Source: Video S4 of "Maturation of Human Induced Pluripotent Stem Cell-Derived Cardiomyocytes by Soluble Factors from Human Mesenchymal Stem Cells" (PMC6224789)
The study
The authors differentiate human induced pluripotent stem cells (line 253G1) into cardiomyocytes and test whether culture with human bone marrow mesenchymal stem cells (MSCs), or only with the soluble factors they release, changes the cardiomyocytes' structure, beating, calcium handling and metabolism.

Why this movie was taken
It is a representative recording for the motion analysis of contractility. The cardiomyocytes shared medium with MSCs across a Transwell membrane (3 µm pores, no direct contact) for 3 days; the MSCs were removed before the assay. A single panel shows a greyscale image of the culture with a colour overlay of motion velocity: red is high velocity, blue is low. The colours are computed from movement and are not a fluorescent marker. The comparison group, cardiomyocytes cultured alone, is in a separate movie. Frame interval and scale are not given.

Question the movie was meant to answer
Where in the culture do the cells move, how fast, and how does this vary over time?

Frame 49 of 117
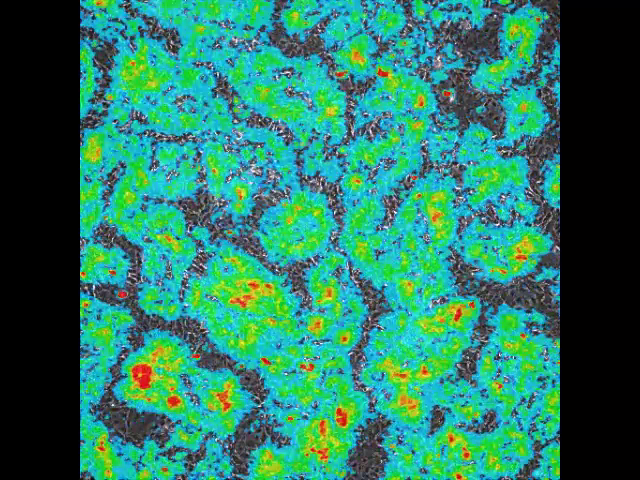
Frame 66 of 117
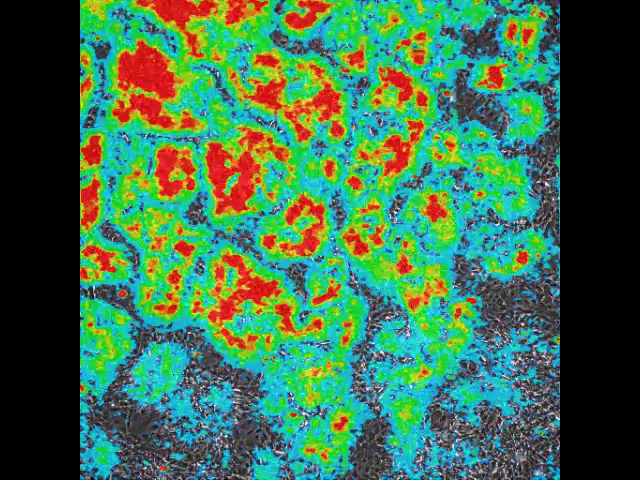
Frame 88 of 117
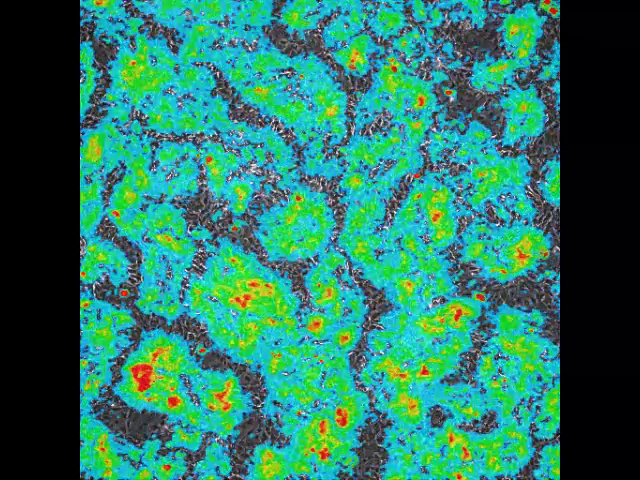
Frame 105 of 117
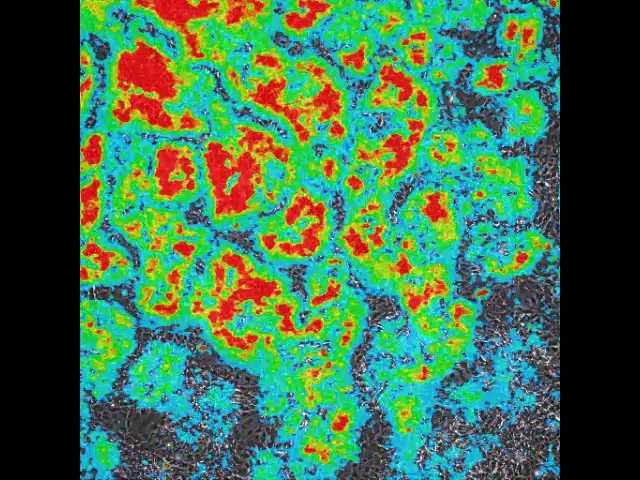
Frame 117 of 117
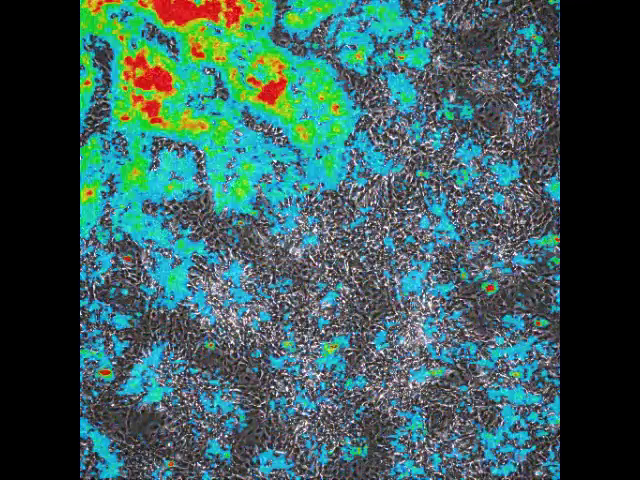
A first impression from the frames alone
Recoil appears to cross a single cell group from one end to the other, although the group shortens almost as a whole. Seen: in shortening (14, 27, 40, 66, 105) nearly the whole group is at top speed in one frame. In recoil the fast spot moves. It starts in the part of the group nearer the entry side (97, 110), and at 7 and 20 it is still mostly there. By 34, 47, 60 and 73 it is spread in fragments around the rim. It ends at the opposite edge (87, 100, 113, with a remnant at 10 and 49). Ordering the frames by the 13-frame beat gives the same passage each time. The notes describe sequence between groups, not a relaxation front inside one. Inference: relaxation may pass from cell to cell within the group, either through a gradient in calcium removal or action potential duration, or mechanically, with the first yielding cells being stretched by those still contracted. Non-uniform relaxation of this mechanical kind is known between sarcomeres in striated muscle. Alternatively, the point of zero displacement may shift as neighbours let go in turn.

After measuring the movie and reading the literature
Heart-cell clump lets go in stages
In a dish of beating human heart cells, the upper-right and middle of one clump relax before its lower and upper-left parts on all eight beats measured, a much larger stagger than when the clump shortens, but this is not a sweep from one end to the other and its cause is untested.

The claim is that one cell group shortens as a whole but recoils progressively from the entry side to the opposite edge. Staggered recoil is real; the end-to-end passage is not confirmed, and "as a whole" is approximate.

mmc7 is the overlay-free recording of the same field in step with this movie, so the signed-vector test the reader asked for could be run. The group pulls inward, then expands outward. Local strain, which does not depend on where the fixed point lies, reaches half-relaxation at 2.0-2.1 frames in the middle and upper-right and 3.6-3.7 in the upper-left and bottom, in that order on 8 of 8 beats; half-contraction spans 0.45 frame. Unsaturated vectors and overlay colours agree on early upper/right and late left/bottom. A synthetic recoil with one common time course does not reproduce this and biases the early spot late. A moving zero point alone therefore fails.

Several results limit the claim. A plane explains a quarter of the timing variance and the entry-side upper-left is late. Projected displacement gives a milder contrast, 0.71 frame in recoil against 0.49 in contraction. The late spots also shorten slightly late.

In the wider field, relaxation-time spread exceeds a uniform-time synthetic in 37 of 38 centres, but so does contraction spread, and the relaxation excess beats the synthetic in 32 of 38. The simple count of relaxation spread above contraction spread, 35 of 38, is nearly given by the synthetic (33), because relaxation is slower. This group ranks third of 38. In the one CM-alone overlay movie, 15 of 16 groups show the asymmetry after normalising for lobe width, so nothing ties it to stem-cell factors; mmc5 could not be tested.

I infer locally differing contraction durations. The cause is untested: calcium, action potential, adhesion and stretch cannot be separated, and a true front is not excluded at 13 frames per beat.

The source paper gives snapshots and whole-field velocities. The nearest paper, PMC7511828, reports relaxation spreading from centre to edge of whole sheets in an order unlike excitation; PMC9299844 reports neighbouring 100 µm patches with different contraction durations despite identical action potentials. What is left as new is the scale of one clump and the strain-based order: a modest new case of known heterogeneity.

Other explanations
1) Only the zero-displacement point shifts. Divergence does not depend on that point and is staggered; its centroid moves about 5 px while its peak moves from (y168, x162) to (y201, x155). Under 10%.
2) Local slope of the field-wide wave. Predicts about 0.1-0.2 frame over the group, against 0.65 (overlay) to 1.7 (strain). As sole cause about 5%; it may contribute, since the bottom is slightly late in contraction too.
3) A relaxation front passing cell to cell. Not excluded at 13 frames per beat; against it, plane R2 0.25 and a late upper-left. About 20%.
4) Slower phase exaggerates spread. Partly true: a uniform synthetic gives relaxation > contraction spread in 33 of 38 centres. It does not give the size seen in this group (0.45 against 1.89).
5) Overlay saturation, threshold or codec. Signed flow in a separate file agrees; codec delay was not modelled in the synthetic. About 5%.
6) General viscoelastic lag of rims. Depth-from-rim correlation -0.59 to +0.24 over 13 groups, -0.27 here; may contribute.
7) Early cells stretched by still-contracted neighbours. Compatible. Upper-left strain reads 0.92 then 1.08, but a reference-free pair shows no extra shortening (0.0001). No positive evidence.

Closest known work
Nearest: PMC7511828 (opened in passages). In iPSC cardiomyocyte sheets, excitation crosses the sheet, contraction forms a synchronous movement, and relaxation spreads from centre to periphery; authors suggest faster calcium uptake or passive stretch. Same: relaxation order departs from activation order. Differs: whole sheet in a 1,365 µm window, not one clump.
PMC9299844 (opened in passages). On rigid substrates adjacent 100 µm squares differ in contraction duration and start time and can be multi-peaked, stable from beat to beat, despite identical action potentials. Same: local duration differences. Differs: motion magnitude, not signed strain.
PMC5583397 (opened in passages): same convergence measure for contractile centres; no comparison of relaxation timing in the passages read.
PMC5805275, PMC8886216: abstracts only.
Left as new: only the clump scale and the strain-based order in one group.

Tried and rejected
End-to-end sweep. Centre-to-rim rule: r with radius 0.12, mixed signs over groups. Zero-point shift alone. My earlier use of "35 of 38 centres relax with more spread than they contract" as evidence: withdrawn, since a uniform synthetic gives 33 of 38. My earlier "not special": this group has the third largest relaxation spread of 38 centres. My earlier "timing unrelated to activation": pixel r is -0.30 within the group, but the late strain spots are also slightly late to shorten. MSC-factor specificity: one CM-alone field shows the same asymmetry, 15 of 16 normalised. Conversion to ms is inference only (about 51 ms per frame if 117 frames span 6 s).

